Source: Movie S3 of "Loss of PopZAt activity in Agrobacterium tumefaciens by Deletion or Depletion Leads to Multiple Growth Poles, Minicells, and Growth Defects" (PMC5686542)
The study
A. tumefaciens is a rod-shaped bacterium that normally elongates by adding peptidoglycan at one pole, the growth pole, where PopZ is located. The authors study what PopZ does by deleting it, depleting it, or removing single domains.

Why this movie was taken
It follows the depletion strain RS-popZ live. In this strain the native ribosome binding site of chromosomal popZ is replaced by a riboswitch, so PopZ is translated only when theophylline is added. Here there is no theophylline; cells were grown about 16 h without it before observation began. Cells are in LB in a microfluidic chamber (ceiling 0.7 µm). The movie is a single greyscale transmitted-light panel (apparently phase contrast) with no fluorescent marker. The methods state one image every 10 min; the file has 66 frames, about 33 distinct, so many are repeats. No clock or scale bar is visible in the frames supplied.

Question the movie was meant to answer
How do cell shape, growth and division proceed over time in cells depleted of PopZ?

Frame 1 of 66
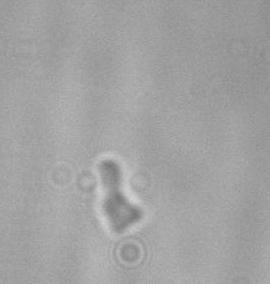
This is an *Agrobacterium tumefaciens* cell that has already lost its simple rod shape after about 16 h without theophylline, when the riboswitch blocks new PopZ synthesis and existing protein is diluted or degraded. Normally, the cell inserts new peptidoglycan at a single growth pole, where PopZ resides, while the old pole stays largely inert. Before division, growth shifts to midcell, where FtsZ and its partners build the septum; the two poles made there become the daughters' growth poles. In other work, PopZ also helps anchor the chromosome's centromere region at the growth pole, so its loss could disturb wall growth, DNA segregation and division together.

The cell here has one narrow, rounded arm joined through a waist to a broader body that splits into two blunt tips. Three ends imply that at least one extra pole formed earlier, probably because growth was no longer confined to one site. The waist may be a division site, but it could also be a junction between a branch and a swollen body, or two daughters still touching. Contrast comes from cell density and thickness, so neither PopZ, DNA nor the division ring is visible. The coming frames test whether these tips elongate, whether they branch again, and whether the waist divides.

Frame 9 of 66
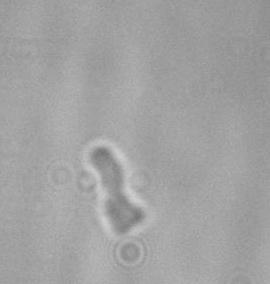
The cell keeps growing, and most of the new length goes into one arm. Over roughly 40 min (counting the repeated frames), the narrow arm lengthens by about 60% from waist to tip, while the distance from waist to blunt tips hardly changes; the whole cell gains roughly a quarter. Wall synthesis therefore remains strongly one-sided at this stage, even though PopZ should be low. The peptidoglycan machinery probably still works at or near that arm's tip, kept there by residual PopZ or by other polar factors. Without a wall label, insertion along the arm is also possible.

The arm also curves as it extends and its end becomes slightly rounder. This may mean that new wall is added unevenly around the tip, although contact with something in the shallow chamber could also bend it.

The waist keeps the same width throughout, so if it is a division site, constriction is slow or stalled. The two blunt tips look inactive for now, perhaps old poles or a branch that has stopped growing.

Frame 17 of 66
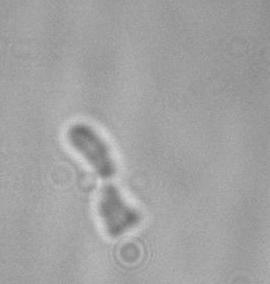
The cell divides, so PopZ depletion has not abolished division here. For the first 20 min or so the waist stays a continuous neck, then within roughly 10-20 min it pinches to a clear gap. The earlier idea of a stalled constriction was therefore wrong: the waist lay at or very near a division site. FtsZ and the septal wall enzymes probably still assembled there, although the two cells may remain attached at their tips.

The two products inherit different shapes. One is a smooth, slightly curved rod; the other keeps both blunt tips and gains a tapered new pole, giving it three ends. Division thus passes the older branching defect to one daughter.

The body beside the septum also lengthened while its blunt tips barely changed. This suggests wall synthesis near the division site, as in normal cells, so the arm's earlier growth may not have come only from its outer tip. Whether each daughter received a complete chromosome cannot be seen.

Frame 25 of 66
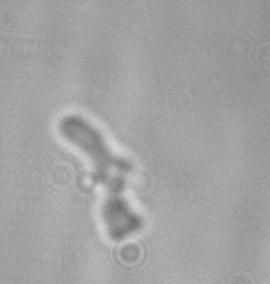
Both daughters now grow mainly from the new poles made at division, and the smooth rod's new pole splits in two. Over roughly 40 min, the rod's septum-side end broadens, then forks into a short side lobe and a second lobe that continues past the sister cell. The three-ended sister extends a narrow bud from its tapered new pole, while its two blunt tips barely change. Growth at new poles is normal in this species, so PopZ loss has not erased the choice of which end grows; what fails is keeping growth to one focused zone at that end.

Probably the wall-building machinery, no longer gathered into one cluster, separates into two patches that each push out a tip; in cells lacking popZ, Y-shapes are known to arise by a growth pole splitting in two (PMC5553026). The sisters also press into each other here, which could help deflect the tips, and their overlap makes exact boundaries uncertain. The rod's outer end keeps its shape, as expected once division has turned it into an old pole: PopZ normally leaves the old pole for the new one within minutes of division (PMC5553026). Its stillness now therefore says little about whether it grew before division. Branching can evidently arise afresh in a daughter born as a smooth rod.

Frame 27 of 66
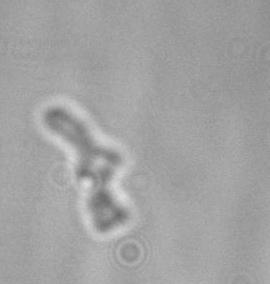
The rod's forked end keeps both of its tips: over this roughly 10 min step the side lobe and the lobe beside the sister become better defined and perhaps slightly longer. Neither has clearly taken over, as expected if wall-building enzymes are split between two sites with too little PopZ to gather them into one. The change is small, though, and part of the sharper outline may come from a slight focus shift.

The rod's outer end and the sister's two blunt tips hold their shape, so these ends still look inert. Both cells shift together with almost no change in relative position, which suggests that they remain attached, by unfinished separation or by adhesion. The narrow bud between the lobes now touches or overlaps the rod, so my assignment of it to the sister is less secure; it could be a third outgrowth of the rod.

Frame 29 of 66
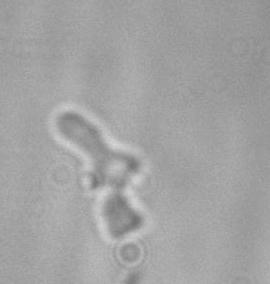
The rod keeps wall growth going at its forked new end, most clearly in the side lobe. Over this roughly 10 min step, after allowing for the movement of the whole pair, the side lobe extends from the rod's body and bends toward the sister; the cell measures about a tenth more from outer pole to side-lobe tip, though part of that may be a focus change. The lobe nearer the sister persists, but its end now lies across a particle stuck in the chamber, so its apparent separate tip is not reliable. Neither lobe has clearly taken over, which fits the idea of two competing growth zones, probably because too little PopZ remains to hold the wall-building enzymes in one cluster. Their darker tips may simply be thicker or differently focused, so they do not show where those enzymes are.

The rod's outer pole and the sister's blunt tips again barely advance. Both cells shift together past the stationary particle, so this is real cell movement, and their unchanged spacing favours continued attachment. The narrow bud still bridges the fork and the sister's tapered end; it could belong to either cell or be a remaining link between them.

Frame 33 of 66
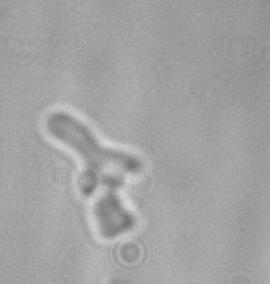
The rod keeps extending its forked new end, most clearly at the lobe pointing away from the sister. After allowing for the pair's drift, that lobe lengthens by roughly a fifth to a quarter over about 20 min and stays narrow. The lobe beside the sister's shoulder extends a little; the rounded bulb it seems to carry is largely the particle that was already stuck in the chamber, which the lobe now crosses, so it does not show a tip widening. Two narrow growing lobes are what might happen when too little PopZ remains to hold the wall-building machinery in one compact cluster.

The bud between the lobes now stands apart from the rod and joins the sister's tapered pole through a narrow neck. This favours my original assignment to the sister, though hidden contact with the rod remains possible. The rod's outer pole and the sister's two blunt tips still barely advance, so growth stays biased toward the ends made at division.

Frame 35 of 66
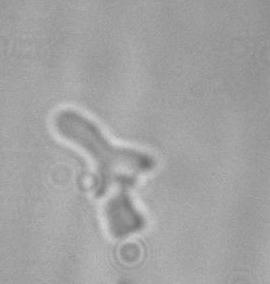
The rod keeps extending its forked new end, and both branches are narrow. The branch beside the sister is a slim, tapered process, now clear of the stuck particle it had crossed as the joined cells drifted; its slender outline confirms that this tip has not widened.

After allowing for the drift, the branch pointing away from the sister gains slightly over this roughly 10 min step, while the other changes little beyond its clearer outline. Two narrow tips fit the split of one growth zone into two small ones, probably because too little PopZ remains to hold the machinery together.

The sister's bud now looks like a crossbar on its thin neck, perhaps a widening new pole, though its shape changed little. The rod's outer pole and the sister's blunt tips remain inert.

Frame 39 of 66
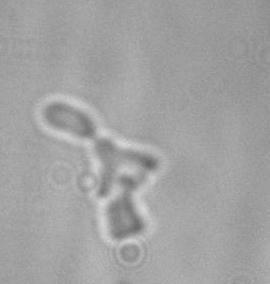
The rod divides, so a cell that branched after birth can still place and complete a constriction. Its body narrows just behind the fork in the first 10 min, then pinches to a gap in the next 10, roughly 120 min after the previous division first showed a gap. FtsZ and its septal partners probably assembled there despite low PopZ, although the two products may still be joined at their tips.

From outer pole to the side branch's tip, the rod also lengthens by roughly a fifth, mostly by pushing its outer half away. New wall near the division site would explain this, as in normal predivisional growth, though some straightening may contribute.

The products again differ: one is a short, smooth cell, the other a slender three-ended cell carrying both branches and a new pole. Branching is thus again passed to one daughter, whose thinness raises the question, unanswerable here, of whether it received a full chromosome. The first sister's bud looks more like a rounded knob, while its blunt tips barely change.

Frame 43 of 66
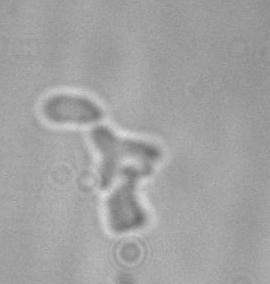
The newly divided cells pivot against each other instead of staying in line: the short, smooth cell swings at the division site, and its tapered new pole begins to slide past the new pole of the branched cell. This supports completed septation, with the poles held by adhesion or a flexible remnant.

The branched cell lengthens by perhaps a tenth between its new pole and the tip of the branch beside the first sister, and its new pole becomes fuller. The side branch hardly lengthens, so growth may be shifting to the fresh pole, as is normal here, but 20 min is too short to be sure.

The first sister's neck and bud thicken and extend slightly. A faint arm between bud and side branch becomes clearer in the last 10 min, perhaps the bud itself splitting, although it could belong to the branch tip. The sister's blunt tips stay inert.

A separate, unbranched rod appears nearby for one time point and is then gone, so visible branching is not universal in this chamber.

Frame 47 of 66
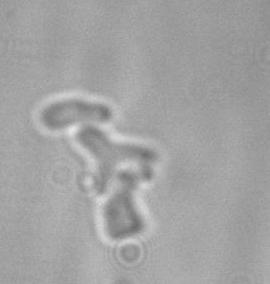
Both products of the latest division now grow from the poles that division made. Over about 20 min the short, smooth cell pushes a narrow nub out of its tapered new pole, first as a small knob and then as a fuller, blunt extension, gaining a little over a fifth in length while its outer pole keeps its shape. The branched cell lengthens by about a tenth at its own new pole, which also broadens as the two poles slide past each other, and its older branches barely advance. This supports the suggestion that its growth was shifting to the fresh pole. A new division site can therefore probably still recruit wall-building enzymes despite low PopZ, drawing growth away from older tips. The smooth cell's new pole remains single so far; the earlier rod forked at this stage.

The faint arm near the first sister's bud is now a distinct small lobe just beyond the side branch's tip. Its link to the bud looks weaker, so my idea that the bud was splitting is less secure. The sister's blunt tips remain inert.

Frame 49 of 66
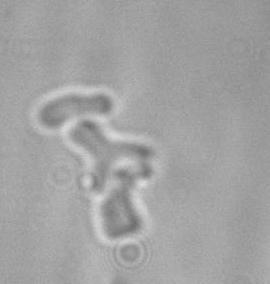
The two newest poles keep growing, but by widening more than lengthening. In the short, smooth cell, the narrow nub fills out over about 10 min into a rounded end nearly as wide as the body, while overall length rises only a few percent. The wall-building enzymes there are probably spread over a wide cap rather than held in a tight cluster, as low PopZ would predict. The cell also bows around its neighbour's pole, so contact may be deflecting the tip.

The branched cell's new pole advances slightly further than its side branch and becomes broader and lopsided, with a shoulder on one flank. The earlier rod's new pole also broadened before it forked, so this could be the start of another split, but only one tip is clear so far.

The older branches and the first sister's blunt tips barely change. The small lobe again seems bridged to the sister's bud, so its owner remains unresolved and the weaker link I described at frame 47 is not reliable evidence against bud splitting.

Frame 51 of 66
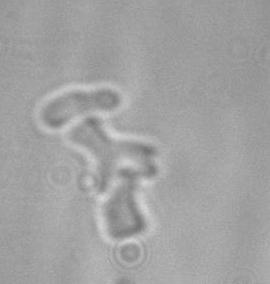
The branched cell is widening its newest pole into a flared end with two corners, which strengthens the suspicion that this pole is starting to split. Over about 10 min, the shoulder on one flank pushes outward against the drift of the whole group, while the denser tip beside the smooth cell hardly advances. The wall-building enzymes there probably now work at two places across a broad cap, as too little PopZ would allow. Pressure from the neighbour lying across this pole could also flatten it, and there is no cleft between the corners yet.

The smooth cell lengthens by roughly 6%, nearly all at its new pole, which swells into a rounded knob behind a shallow narrowing. That narrowing more likely marks where new wall meets the older body than a division site, but it is worth watching.

The older branches, the sister's bud and her blunt tips move with the drift without clear growth, so activity stays with the newest poles.

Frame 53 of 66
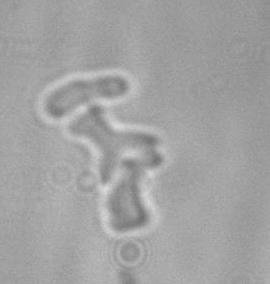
The branched cell's newest pole is now opening into two lobes. Over about 10 min, and allowing for the group's drift, the flank corner moves further out and the dense tip becomes a more distinct knob, with a shallow dip in the edge between them. A true cleft is still missing and the neighbour lies across this pole, so the split is likely but not proven. If it continues, it would repeat in a second generation what its parent rod's new pole did: wall-building enzymes go to the right end, but probably settle in two places when PopZ is scarce.

The smooth cell lengthens by several percent, almost all in the knob beyond the shallow narrowing. The narrowing keeps its distance from the outer pole without clearly deepening, which supports a boundary between older body and new wall over a division site.

The older branches barely extend. The first sister may have lengthened slightly at her neck, but her blunt tips look inert.

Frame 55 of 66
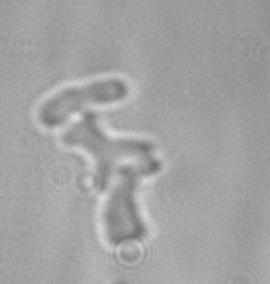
The branched cell's newest pole keeps separating into two lobes, which makes a second-generation split more likely. Over about 10 min, allowing for the group's drift, the dense knob advances slightly toward the smooth cell while the flank corner moves away from it. The distance between them grows by roughly a tenth, and the edge they share now encloses a clearer pocket beneath the neighbour. Wall-building enzymes probably remain active at both sites, though overlap with the smooth cell still hides part of the cleft.

The smooth cell gains about 8% in length, almost all in the part beyond the shallow narrowing, whose outline does not deepen. Its new pole stays single, so low PopZ does not force every new pole to fork promptly.

The first sister also lengthens by about a tenth between her bud and blunt tips, mostly along the neck and tapering body, consistent with growth on her new-pole side. The small lobe beside the side branch moves further out from her bud by roughly a sixth, while the bud and the branch tip keep their spacing. It is therefore an active tip, perhaps the second arm of her own split new pole, though a fork of the branch tip fits too. The notch between her blunt tips comes from a stationary particle she has drifted onto, not from branching.

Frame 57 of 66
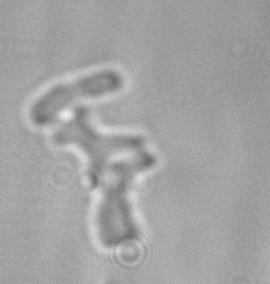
The smooth cell keeps elongating from its new pole. It gains about 7% in length over this roughly 10 min step, again almost all beyond the narrowing. That narrowing now lies close to mid-cell and carries a paler band, but its outline is no deeper, and it has stayed about one birth length from the outer pole while the far half grew. This best fits a lasting boundary between the body inherited at birth and new wall. A young division site there cannot be excluded, since about 90 min have passed since the last division, against roughly 120 min for the previous cycle. Continued narrowing would settle it.

The branched cell's two newest lobes stay separate and spread by roughly a further tenth, so the split persists without proof of a full cleft. The side branch's darker tip probably reflects contact with a stationary particle, not growth.

The first sister lengthens by nearly a tenth between bud and blunt tips, again mainly along her neck and tapering body, although the particle blurs her far edge. Wall synthesis thus continues on her new-pole side while the tips look inert.

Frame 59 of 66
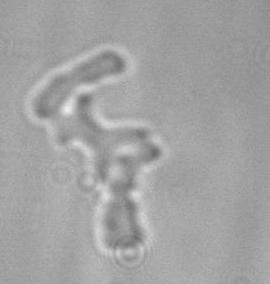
The first sister now appears to be starting division. A waist has formed between her broad, blunt-tipped body and her narrower new-pole side, with indentations on both flanks. The cell also lengthens by roughly a tenth, as her bud moves away while her blunt tips stay beside the stationary particle; over the last 30 min she has gained about a third, far faster than before, as expected if wall synthesis has moved to the region of the coming septum. FtsZ and septal enzymes probably act at this waist, about 220 min after her birth, compared with roughly 120 min for the rod's cycle. If it closes, the two blunt tips and the bud would go to different daughters; overlap with the side branch means this still needs confirmation.

The branched cell's newest lobes spread clearly, their tips about a quarter further apart, which strengthens the case for two growth sites. A sheet-like region still joins them on the flank side, so the cleft is shallow.

The smooth cell gains about 6%, but its pale mid-cell band becomes less distinct and the narrowing no deeper, so nothing yet shows division there.

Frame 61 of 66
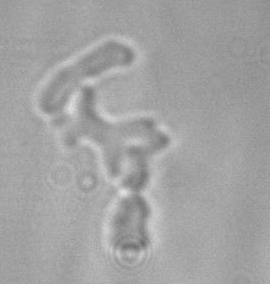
The first sister's waist now constricts deeply, about 230 min after her birth, confirming it as a real division site. Within roughly 10 min a pale cleft opens across most of the waist, but a narrow dark link remains on one flank, so septation is far advanced without being shown complete; touching new poles could give the same view. The bud-bearing half lengthens by perhaps 15-20% as its bud moves away, consistent with new wall near midcell. The broad half keeps the blunt tips and gains a rounded new end; the other inherits the neck and bud. Once again, low PopZ permits constriction, but abnormal shapes are passed on.

The branched cell's two newest lobes spread by roughly another 15%, supporting separate growth zones. A small extra knob appears between the flank lobe and the smooth cell's end; it could be a third outgrowth or part of either cell. The smooth cell lengthens by perhaps 5-8%, beyond its mid-cell narrowing, which remains shallow.

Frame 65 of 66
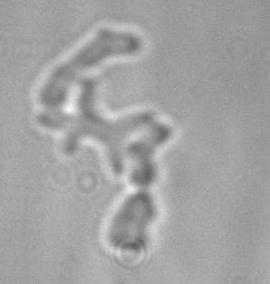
The branched cell's newest pole now appears to be making a third outgrowth. The faint knob from frame 61 becomes a distinct, stubby process over about 20 min, joined to the pole near the base of the flank lobe. The two earlier lobes also keep extending, their tips ending up about a quarter further apart. A pale gap separates the process from the smooth cell's end, favouring the branched cell as its owner, though contact could hide a link. Wall-building enzymes probably now act at several sites on this pole, as expected with too little PopZ to gather them.

The smooth cell lengthens by roughly 5-10%. Its free end gains an angular shoulder beside a dense, narrower tip, perhaps an early split or simply a bend; the mid-cell narrowing stays open and shallow.

The first sister's halves stay divided by the pale cleft while the broad one tilts at the junction, which favours completed septation with adhering poles. A dark contact is still seen on one flank, however, so a remaining bridge is possible. The bud-bearing one rounds at its new end. Growth and constriction thus persist, but misshapen, branched cells accumulate.

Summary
*A. tumefaciens* normally gathers its wall-building enzymes at one growth pole, then shifts growth to midcell for division; the two new poles become the daughters' growth poles. Here, after about 16 h without theophylline, that order survives partly. Times assume 10 min per distinct image.

The starting cell already has three ends. One arm lengthens by about 60% in 40 min, and the cell divides by about 70 min (frame 15). One product is a smooth rod whose new pole forks by about 110 min (frame 23); its other pole stays inert. The rod divides at about 190 min (frame 39) into a smooth cell and a branched cell. Both then grow mainly at their newest poles: the smooth cell extends from one, doubling its length, while the branched cell's widens, splits and probably gains a third outgrowth by 320 min (frame 65). The three-ended sister, with a budded new pole, lengthens quickly from frame 53 and constricts deeply at about 300 min (frame 61), though a link on one flank may remain. Three or four cells result, most of them misshapen. Probably too little PopZ remains to hold the enzymes in one cluster.

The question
The movie answers this partly. Cells keep growing, mostly at ends made by division, but these ends often widen and branch: first in a rod born smooth (frames 21-33), then in its branched daughter (frames 49-65). Division continues, with two constrictions closing (frames 15 and 39) and a third nearly or fully closed (frame 61), but it yields unequal cells, and existing branches pass to one daughter. The smooth cell keeps one growing tip for most of its life, so branching is not automatic.

One lineage, no theophylline control and no PopZ signal mean the movie cannot show how depleted each cell is or that PopZ loss causes each defect. The paper's deletion-strain movie does show new poles splitting soon after division, and independent work on cells lacking popZ reports Y-shapes made the same way (PMC5553026). DNA and wall synthesis are also unseen.

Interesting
1. Choosing the growing end and focusing growth there may be separate steps. Forks arise at new poles while old poles stay inert. I am moderately confident; overlap hides some tips. Short pulses of fluorescent D-amino acids, with a tagged growth-pole protein, would show whether one zone splits or a second forms.

2. A fresh division pole may draw growth away from older branches: the side branches nearly stop as the new pole swells (frames 43-51). This could mean competition for a limited pool of enzymes, or simply aging of tips. Confidence is low to moderate: a small lobe between the side branch and the sister's bud keeps growing (frames 47-61), and if it belongs to the branch, that branch has not stopped. Sequential D-amino acid labels, with and without an FtsZ block, would test it.

3. Division timing is uneven. The rod divided after about 120 min and its sister constricted deeply only after about 230; the smooth cell had not divided after 130. Unequal chromosome inheritance is one guess, since cells lacking popZ often produce daughters without DNA (PMC5553026), and the small bud-bearing half could be one. Confidence is low, with one lineage. DNA stain, labelled origins and FtsZ across many lineages, compared with theophylline-fed cells, would test it.

